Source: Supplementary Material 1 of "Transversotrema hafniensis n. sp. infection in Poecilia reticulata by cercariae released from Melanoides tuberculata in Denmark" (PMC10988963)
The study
Guppies (Poecilia reticulata) bred in a 700 L private aquarium in Copenhagen showed tremor, flashing and body scratching. Two were euthanised and examined by light microscopy; digenean flatworms of the genus Transversotrema were found in their scale pockets. The authors then examined the parasite's form, DNA sequences and source.

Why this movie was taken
It accompanies the first parasitological examination and shows parasites released from the scale pockets, before preservation in ethanol. The file has no descriptive caption; the text links it to these parasites. No fluorescent marker or label is mentioned; haematoxylin staining was done later, on preserved worms. The paper describes adults as dorsoventrally flattened, wider than long (about 0.6 by 1.2 mm), with a ventral sucker, a pharynx and paired eyespots. Single panel, no printed clock or scale bar; frame interval and magnification are not stated. The first and last frames show different fields, so the view may move or cut.

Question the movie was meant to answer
What do the parasites look like and how do they behave once outside the scale pockets?

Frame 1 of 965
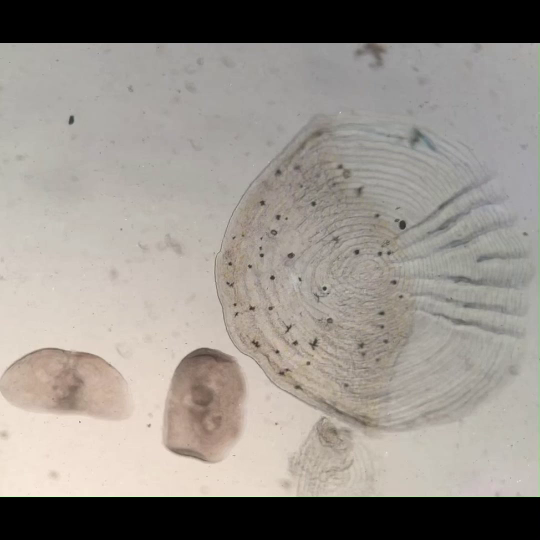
Two Transversotrema flukes lie free beside the guppy scale under which worms like these live. Each is a flattened, muscular, unstained animal whose organs show only by their own density. The left worm is spread out, its body much wider than long, with dense tissue gathered at the midline and paler lateral wings. That shape suits a narrow pocket between overlapping scales, and its width is less than half that of the scale. The right worm has turned-in, thickened opposite margins, probably because body-wall muscle is curling it; the rounded midline structures may include the ventral sucker, but I can't assign them securely yet.

The scale shows what the parasite exploits: bony growth ridges, radial grooves across the embedded front field, and a rear field still carrying skin with melanophores. Most of these are compact dots and a few are branched, so pigment is largely gathered toward the cell centres.

In other work, transversotrematid cercariae leave a snail and settle directly under fish scales, where they mature. Here the pocket is gone, so the movie asks what the worms do without it. Both bodies look intact, but a single frame cannot show whether they are moving.

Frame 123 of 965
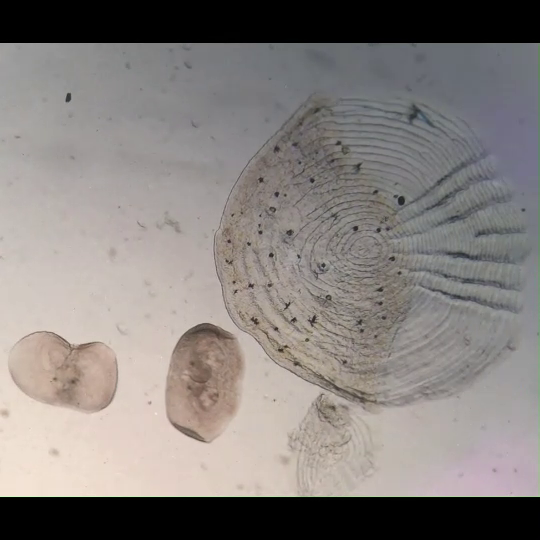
Both flukes are alive and flexing, but neither crawls away: their places relative to the scale barely change. The left worm repeatedly draws in its lateral wings and spreads them again, at least three times. It is now drawn in, about an eighth narrower side to side than when spread. The two wings have become deeper and rounder from front to rear, but the midline itself is no longer, because one margin is indented there. Width traded for depth in the wings is what opposing body-wall muscles would produce around soft tissue of nearly constant volume. The right worm folds and unfolds its wing tips, so the thickened margins I noted earlier are changing folds. Such flexing probably helps wedge a worm between scales; here it finds no opposing surfaces.

Sharper focus shows two small dark spots astride each midline, consistent with the paired eyespots. In the right worm they flank a round, dense body, either pharynx or ventral sucker; the pale paired masses on either side may be testes. The melanophores show no clear pigment movement.

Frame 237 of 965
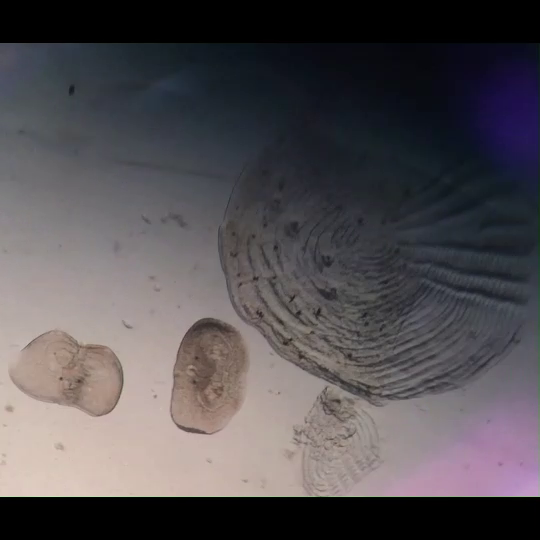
The flukes keep flexing in place: the left worm goes through three more spreads, each followed by a drawing-in, so its muscles are still driving a recurrent cycle rather than a single escape response. Its two wings also act separately. It is now drawn in with one wing tapered and the other rounded, and curved creases gather at the midline notch, where contracting muscle probably buckles the thin body wall. Each spread restores the wide shape, so the body has not stiffened into a contracted state.

The right worm lengthens and shortens across its wings, finishing shorter with both tips turned in and a shallow notch near its eyespots. Eyespots lie toward the head in these flukes, so that margin is probably the front. Neither worm gains ground, perhaps because the sucker has no firm hold, though its attachment is not visible.

The shading over the scale comes from uneven illumination, so it says nothing about melanophore pigment.

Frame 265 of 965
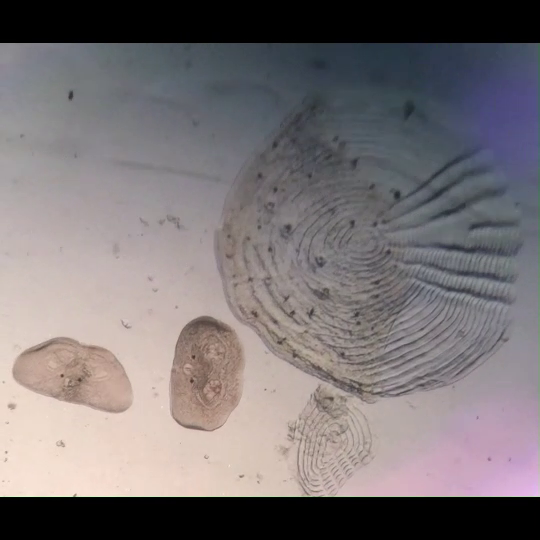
The left fluke completes another spread and begins the next drawing-in, so the recurrent muscle cycle continues. Its midline notch is gone as the wings extend into a smooth half-moon, then the body shortens across its width and the margin dents and thickens again. That dent forms on the side away from the eyespots, probably the rear edge, whereas the right worm's shallow notch was beside its eyespots. Body-wall buckling is therefore not confined to one end. The right worm changes less: its lower wing tip largely unfolds, while the upper tip stays thickened. Neither worm travels.

Clearer focus helps with the organs. In the right worm, a small pale rounded body sits between the eyespots near the presumed front margin, a position that favours pharynx over ventral sucker. The two larger, lobed pale masses lie behind it, one on each side, which fits paired testes, though other reproductive or gut tissue remains possible. The scale's melanophores show no clear change once the variable lighting is discounted.

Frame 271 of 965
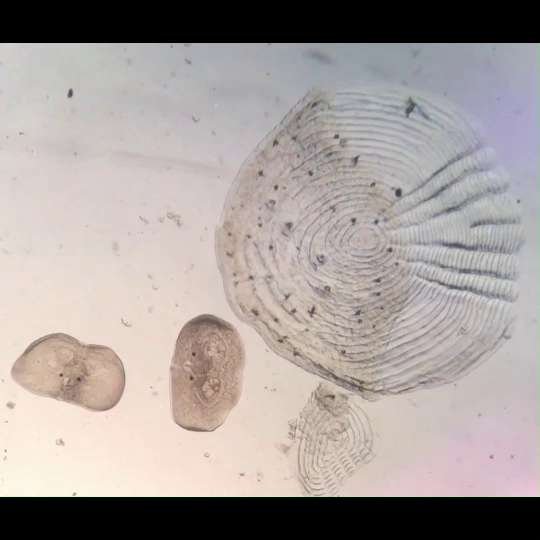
The left fluke continues its drawing-in, and the two wings do different work. The wing nearer the other worm pulls inward and changes from a tapering lobe to a blunt, rounded one, while the far wing's tip barely moves and stays narrower. The dent in the presumed rear margin deepens between them. The eyespots keep about the same spacing, so most of the visible shortening lies in the lateral body rather than in the tissue around the eyespots. Muscle in one wing probably contracts more strongly than in the other, pushing soft tissue into a rounder, deeper lobe; a slight tilt could add to the effect. The right fluke is nearly still, and neither worm gains ground.

The light over the scale evens out, exposing growth ridges that had been lost in shadow. The melanophores keep their positions and mostly compact form, so the brightening is not pigment gathering within the cells.

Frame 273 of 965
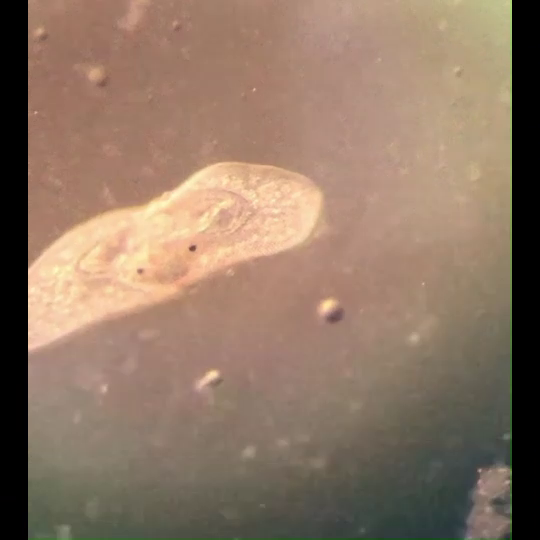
The recording cuts to another field here, so the sudden change in shape is not a contraction, and I can't tell whether this fluke is one of the earlier pair. It lies with one wing fully in view, blunt and rounded, while the other runs out of view. The margin away from the eyespots dips between the wings, like the dent in the left worm, but a single posture can't show whether muscle is contracting now.

The oblique-looking light and larger view bring out the organs. The eyespots flank a rounded, denser midline body near the presumed front, either pharynx or ventral sucker. Behind them lies a paired mass on each side, bordered by a curved line. In other transversotrematids the gut forms a ring enclosing two testes, so these are probably testes with gut beside them, strengthening the earlier reading. The coarse grains filling the wings outside them are probably vitelline follicles, which supply yolk and shell material for eggs; they would suggest a mature worm.

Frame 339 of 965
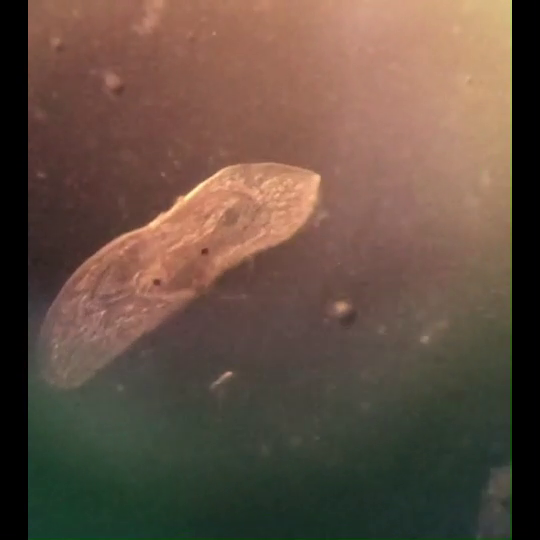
The fluke runs a full cycle of drawing in and re-spreading, so this animal shows the same muscle rhythm in finer detail. The drawing-in is quick: one wing tip bends first, then both wings pull in, making a short, four-cornered body that is deeper from front to rear. It holds this compact form while the rear margin folds into a sharp notch. Re-spreading is staggered, with the wing that had run out of view extending before the other, which fits separate muscle control of each side. The eyespots stay much closer to constant spacing than the wings do, and the worm pivots slightly without travelling past nearby particles.

When the body is compact, the paired masses look rounder and a curved border wraps each one, supporting testes within a gut loop. Fine, regular stippling along the presumed front margin probably marks rows of tegumental spines, known in transversotrematids, which could grip a scale pocket; here they have nothing to brace against.

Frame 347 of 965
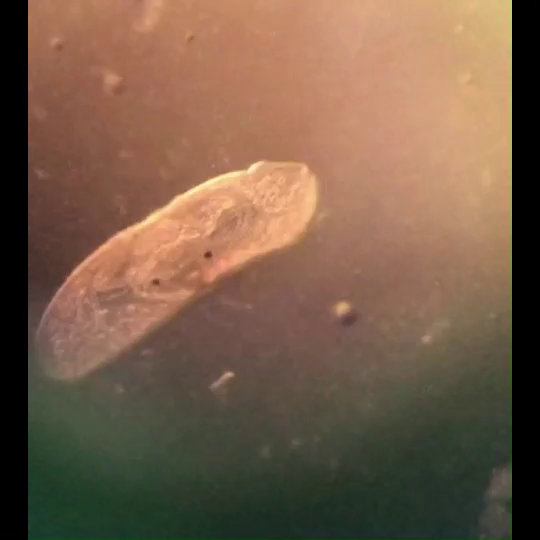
The fluke is probably starting another drawing-in, with the shape change so far concentrated in the mid-body and one wing. The waist fills in first: the dip in the presumed rear margin flattens and the body deepens there from front to rear, while total width falls only slightly. The pointed corner of one wing then blunts, and a small step appears along that wing's rear margin, probably body wall buckling or folding over as the muscle beneath shortens. The other wing tip keeps its shape, which again fits separate control of the two sides. The eyespots stay nearly the same distance apart.

Inside the changing wing, the darker patch within the presumed testis lengthens into an oblique shape, so soft organs probably deform as the muscles squeeze the tissue around them, although the changing light also alters their contrast. The granular tissue beyond keeps its lobular texture, still consistent with vitelline follicles. The worm gains no ground past nearby particles.

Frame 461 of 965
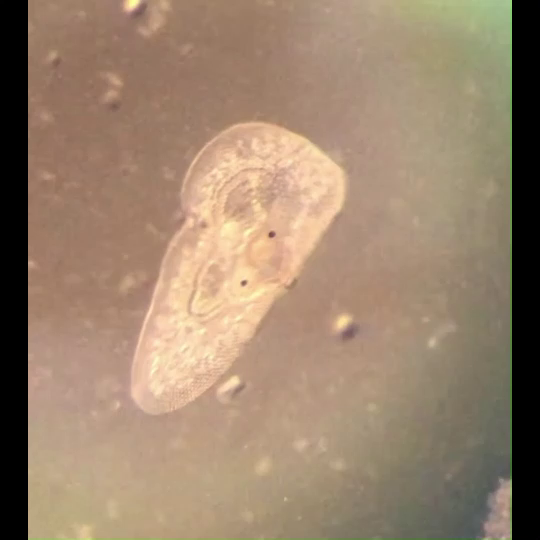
The fluke completes the drawing-in that had just begun, re-spreads, draws in again and is now partway through another spread. This time the cycle shifts it: against a particle that stays put, the eyespots advance most during the compact phases and slip back on spreading. At the full spread in between, they lay only about a seventh of the spread width from where they began, and the body had turned by about 20 degrees. They are now further on, by nearly a quarter of that width, with the turn at about 30 degrees, but this spread is unfinished, so part of that advance may still be lost. Earlier I saw no ground gained; this looks like weak, inefficient creeping, with turning at least as clear as advance. Probably the spined surface or sucker gives slight purchase, or the two strokes meet unequal drag.

At full compaction the front margin also hollows between pointed corners while the rear notch deepens. Re-spreading is again uneven, with the same wing as before leading and the other still broad and blunt.

The gut-like border follows the presumed testes as they go from rounded in compaction to elongated in the extended wing, so soft tissue deforms with the muscle. Ordered stippling now shows across that wing's front half, strengthening the spine interpretation.

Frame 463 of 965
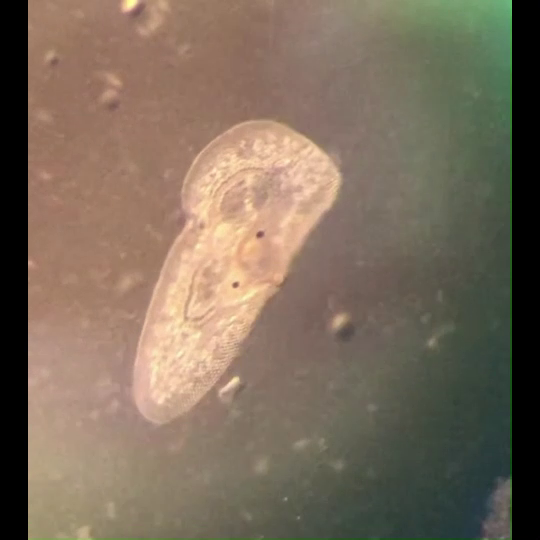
The fluke continues re-spreading, and its mid-body flattens from front to rear as the extended wing reaches a little further out. The eyespots and the front margin beside them draw back together relative to the nearby particles, while the notch in the rear margin stays nearly in place. Much of the backward slip I described on spreading is therefore local shortening of the mid-body, not the whole worm sliding. A thinner middle with a longer wing again fits muscle displacing tissue of nearly constant volume. The eyespots keep their spacing, and the other wing remains broad and blunt.

The gut-like border in the lengthening wing narrows slightly around the presumed testis. A small knob on the front margin, level with the gap between the eyespots, travels back with them, so it is either part of the worm or stuck to it; I can't identify it. Under the changed lighting, the spine-like stippling stands out better along the extended wing's front half, and a hint of it shows at the blunt wing's front corner.

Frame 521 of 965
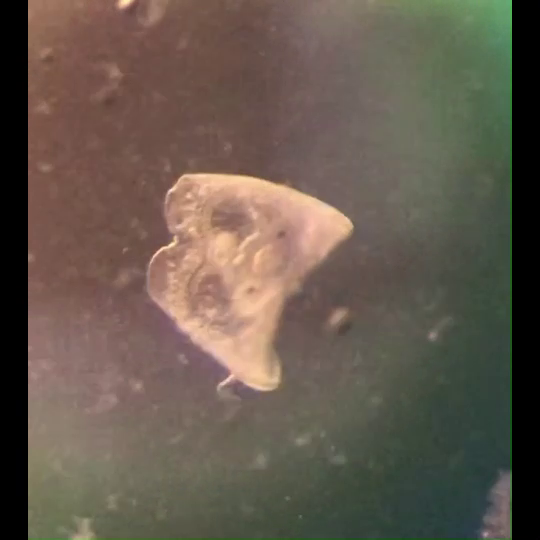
The fluke finishes its spread, with the blunt wing catching up, then draws in again and holds the compact form. The shortening is quick, but the hold is not passive. The front corners stretch forward around a hollowed front margin, while the rear notch deepens until two rounded lobes flank it. The wing that had led the spread also folds and partly unfolds its tip. Local muscle groups are probably still contracting, perhaps with the same movements that would push the body edges into a scale pocket. The eyespots end further forward than before, but this matches the compact-phase advance seen earlier and need not be net travel.

Compaction separates two rounded midline bodies: one between the eyespots, another near the rear notch between the presumed testes. A pale, winding strand beside them could be a reproductive duct. The front body remains compatible with pharynx, but sucker and ovary are still possibilities for these structures. One eyespot fades late, probably from focus or tilt rather than pigment loss.

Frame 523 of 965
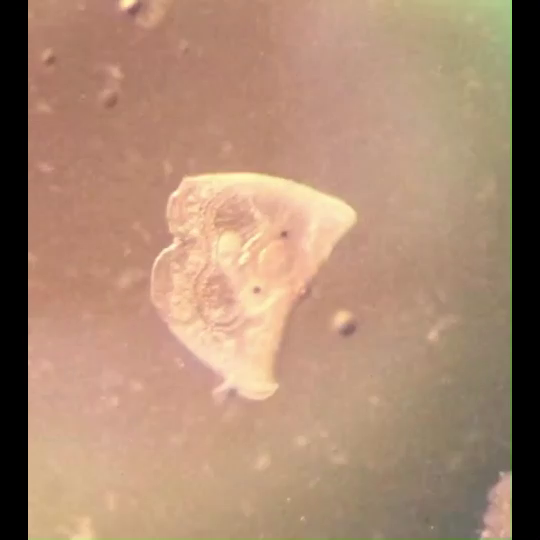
The fluke essentially holds its compact posture over this very short interval: the rear notch and its two flanking lobes persist, the eyespots keep nearly the same spacing, and only the folded wing tip changes a little, as its bent edge shifts. The slight forward shift of the eyespots is too close to the apparent shift of nearby particles to count as travel.

Both eyespots are now crisp, which confirms that the earlier fading was optical rather than pigment loss. Brighter, sharper imaging also separates the organs. The midline body between the eyespots is the larger and has a soft outline, while the rear one is smaller, smooth and uniform; pale strands run obliquely between them, probably ducts. The size difference leaves ventral sucker open for the front body. The presumed testes look coarsely lobed inside their curved borders, and granular tissue fills the rear lobes beyond, probably vitelline follicles squeezed together by the contraction. The small knob on the front margin remains near the midline, still unidentified.

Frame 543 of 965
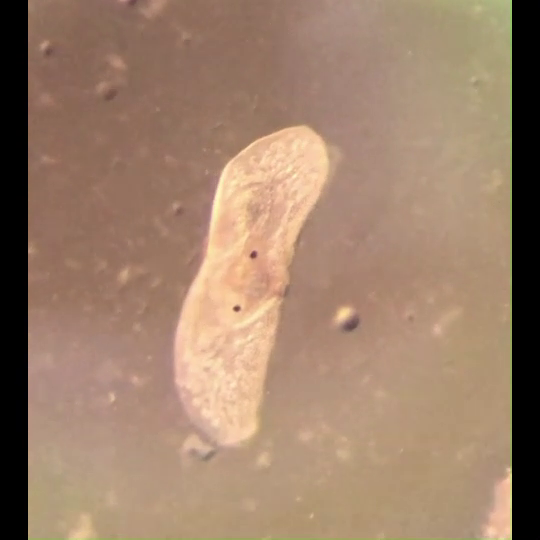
The fluke releases its compact hold and spreads, again in sequence: the folded wing unfolds and lengthens first, then nearly stops while the other keeps extending. Most of the change comes early and the last part is slower. Total width grows by nearly half as the mid-body thins by more than a third, which fits muscle squeezing nearly constant-volume tissue outward. As the folded wing lengthens, its tip carries a small loose particle outward by about a quarter of the spread width. The particle stays against the tip, so the wing is either pushing it or has stuck to it: a spreading wing can move small objects in its way.

The rear notch closes and its lobes smooth into the wings, so those were contraction folds; a shallow waist forms there later. The eyespots and knob move back while the rear margin comes forward, so the earlier advance was largely reversible reshaping rather than net travel.

The gut-like borders stretch into long loops around the presumed testes before losing contrast along with the rear midline body, probably through focus or tilt. An oblique pale ridge, probably a body-wall crease, emerges near one eyespot. Regular stippling along the newly unfolded wing's front edge further supports tegumental spines.

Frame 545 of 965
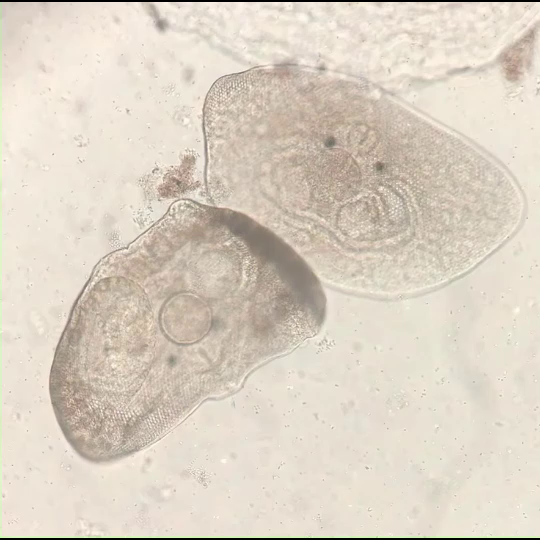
The recording cuts to two flukes in transmitted light, at nearly the same apparent size as the previous worm judged by eyespot spacing, so their new shapes are not responses, and I can't match them to the earlier worms. The upper fluke is spread with a smooth edge. The other has a scalloped front margin, and one wing ends in a dense band where the body wall probably curls up or thickens as muscle beneath it contracts.

The midline organs now separate better. In the upper worm, a small lobed body ahead of and between the eyespots is probably the pharynx; the larger round body just behind is probably the ventral sucker. In the lower worm, a sharply rimmed disc in that place, nearly as wide as the eyespot spacing, fits the sucker, though its smooth interior leaves some doubt.

A double-lined loop wraps a presumed testis in the upper worm, strengthening the gut reading. Regular rows of tiny units now cover broad areas of both flukes, so the presumed tegumental spines extend well beyond the front edge where they had shown most clearly.

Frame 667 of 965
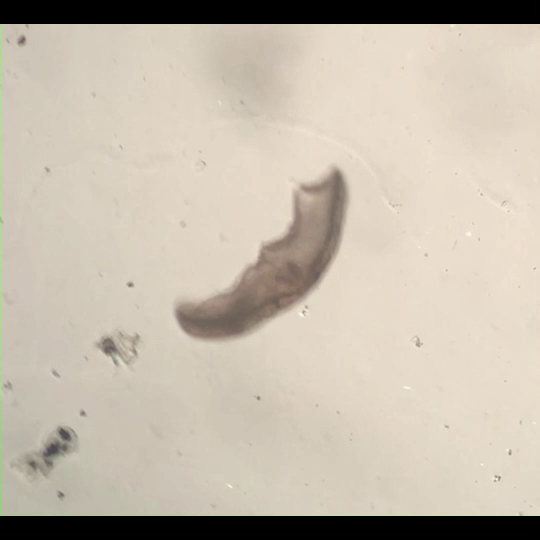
The two flukes hold their postures until the recording cuts away: their outlines and eyespot spacing stay fixed, and they drift together with the debris around them. The dense band in the lower worm also persists, so it is more likely a stable fold or rolled edge than the brief contraction I suggested. They may be flattened under a coverslip or fatigued; stillness alone does not show death.

After the cut, another fluke, or one I can't match, bends strongly out of the flat plane and closes. It starts as a deep crescent with a pale concave face crossed by wrinkles, as expected where muscle shortens one surface and crumples the covering. Within about ten frames that face rolls up and almost disappears, leaving a narrow, dark body, probably as muscle draws the concave margin toward the convex rim. Meanwhile one wing swings outward and straightens while the other stays nearly anchored, widening the gap between tips by a quarter to a third. The body then just begins to widen again, with a scalloped concave margin, so local muscles are probably pulling unevenly. Such cupping could fit the worm to a scale's curve, but here it gains little ground. Its darkness when closed probably reflects thicker, partly edge-on tissue.

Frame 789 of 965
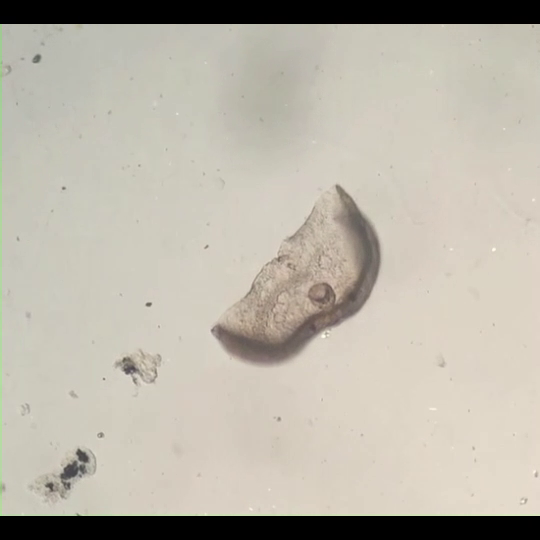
The fluke opens and closes its body like a shallow cup, opening twice with one closure between, so the bending noted earlier is reversible and repeated. On each opening the body deepens from front to rear and shows a broad face; on closing it narrows to a dark crescent. Tip-to-tip width ends about a tenth smaller, but the rolled front edge stays dark, so much of this is probably muscle curling and uncurling the wings rather than simple lengthening.

The eyespots lie along the convex edge, making that the front and the puckered, concave edge the rear. Just behind them sits a round, thick-rimmed cup with a shadowed hollow, best read as the ventral sucker facing us. It is only about half as wide as the eyespot spacing, whereas the disc in the flattened pair was nearly as wide, so the sucker is probably contracted here; a pharynx is less likely from its place behind the eyespots, but not excluded. The worm therefore probably cups toward its ventral side, a posture that could press sucker and margins against a scale. Lobed pale patches on either side fit the testes.

A particle beside the front margin stays next to it throughout, so the flexing produces almost no travel, probably because the sucker faces no surface to grip.

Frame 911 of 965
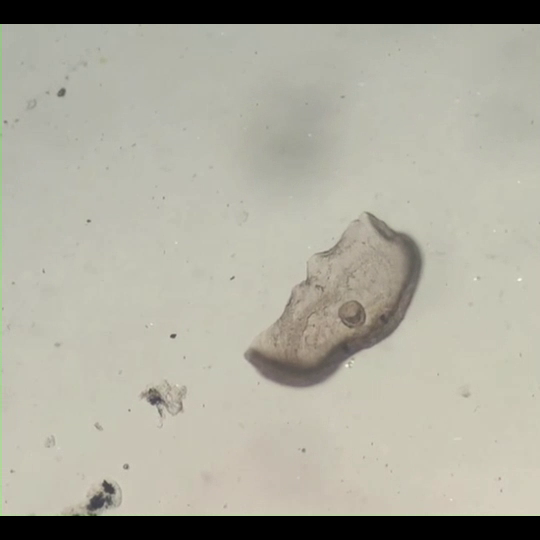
The fluke runs one more closing and reopening of its cup, and the two strokes differ: closing is gradual, while most of the reopening comes in a much shorter burst. As it closes, the rear margin approaches the front rim and dents at the midline, one wing tip hooks over, and the sucker is foreshortened until it is barely visible. Tip-to-tip width rises by about a tenth at full closure, so this is mainly bending or rolling from rear to front rather than drawing the wings together. Some whole-body tilt may add to it.

Reopening is led by the wing that hooked, which flares with a ragged, scalloped rear edge while the other is still narrow. The other then follows, again fitting separate control of each side. Ventral muscle probably drives the slow closing; opposing muscle or elastic recoil could drive the faster release.

Reopened, the worm shows the sucker as a round, rimmed disc just behind the eyespots, strengthening that reading. It shifts only slightly past nearby particles.

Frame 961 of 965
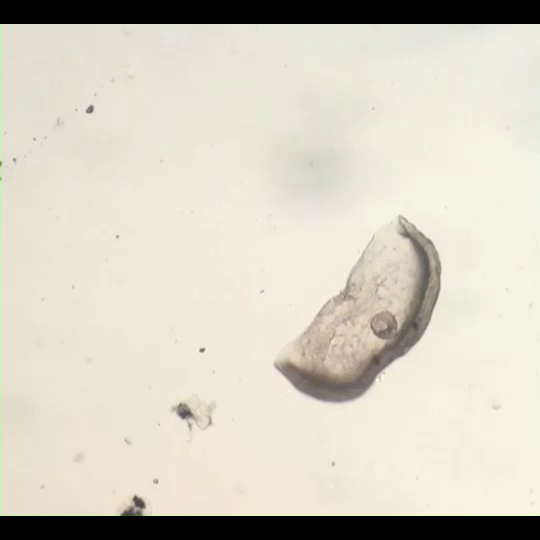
The fluke makes a shallower, lopsided closing of its cup and then reopens partway, so the bending can be graded and largely limited to one side. The wing with the most scalloped rear edge does most of the work: it narrows from front to rear into a dark, pointed blade, then broadens again but stays narrower than it started. The other wing changes much less. As that wing narrows, its scallops merge into one shallow midline dent, probably because uneven local pulls give way to a more uniform bend. Its front edge now shows a pale strip outside a dark crease, best read as a rolled or folded margin.

The sucker dims and foreshortens slightly at the narrowest phase, then faces us again as an open, rimmed disc, still just behind the eyespots. The lobed presumed testis beside it shows more clearly, but mainly because the light has brightened. Worm and nearby particles shift almost together, so the fluke is still active near the end of the movie, but this bend yields little travel.

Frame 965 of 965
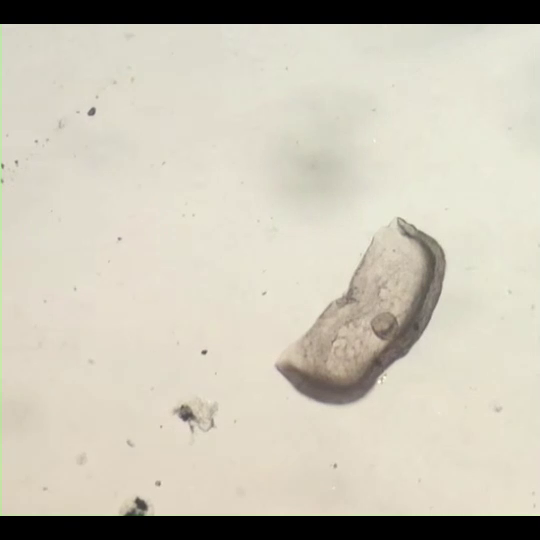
The fluke makes only a small final adjustment in the wing that led the last bend, so that wing's partial reopening continues gently to the end. Its front edge bulges slightly outward, widening the pale strip outside the dark crease, while its tip pulls in a little. The other wing barely changes, again fitting local muscle control. The eyespots keep their spacing and their place relative to nearby particles, so the worm does not travel.

The sucker's bright centre becomes a narrower, shaded crescent within an unchanged rim. Its muscle may be reshaping the hollow, but a slight tilt, focus or the dimmer light could do the same. Lobed pale masses now show on both sides behind the sucker, supporting paired testes.

Across the movie, these flukes can spread, draw in, fold and cup with their wings partly independent. Such flexibility would suit a narrow scale pocket, but in open fluid it yields little displacement.

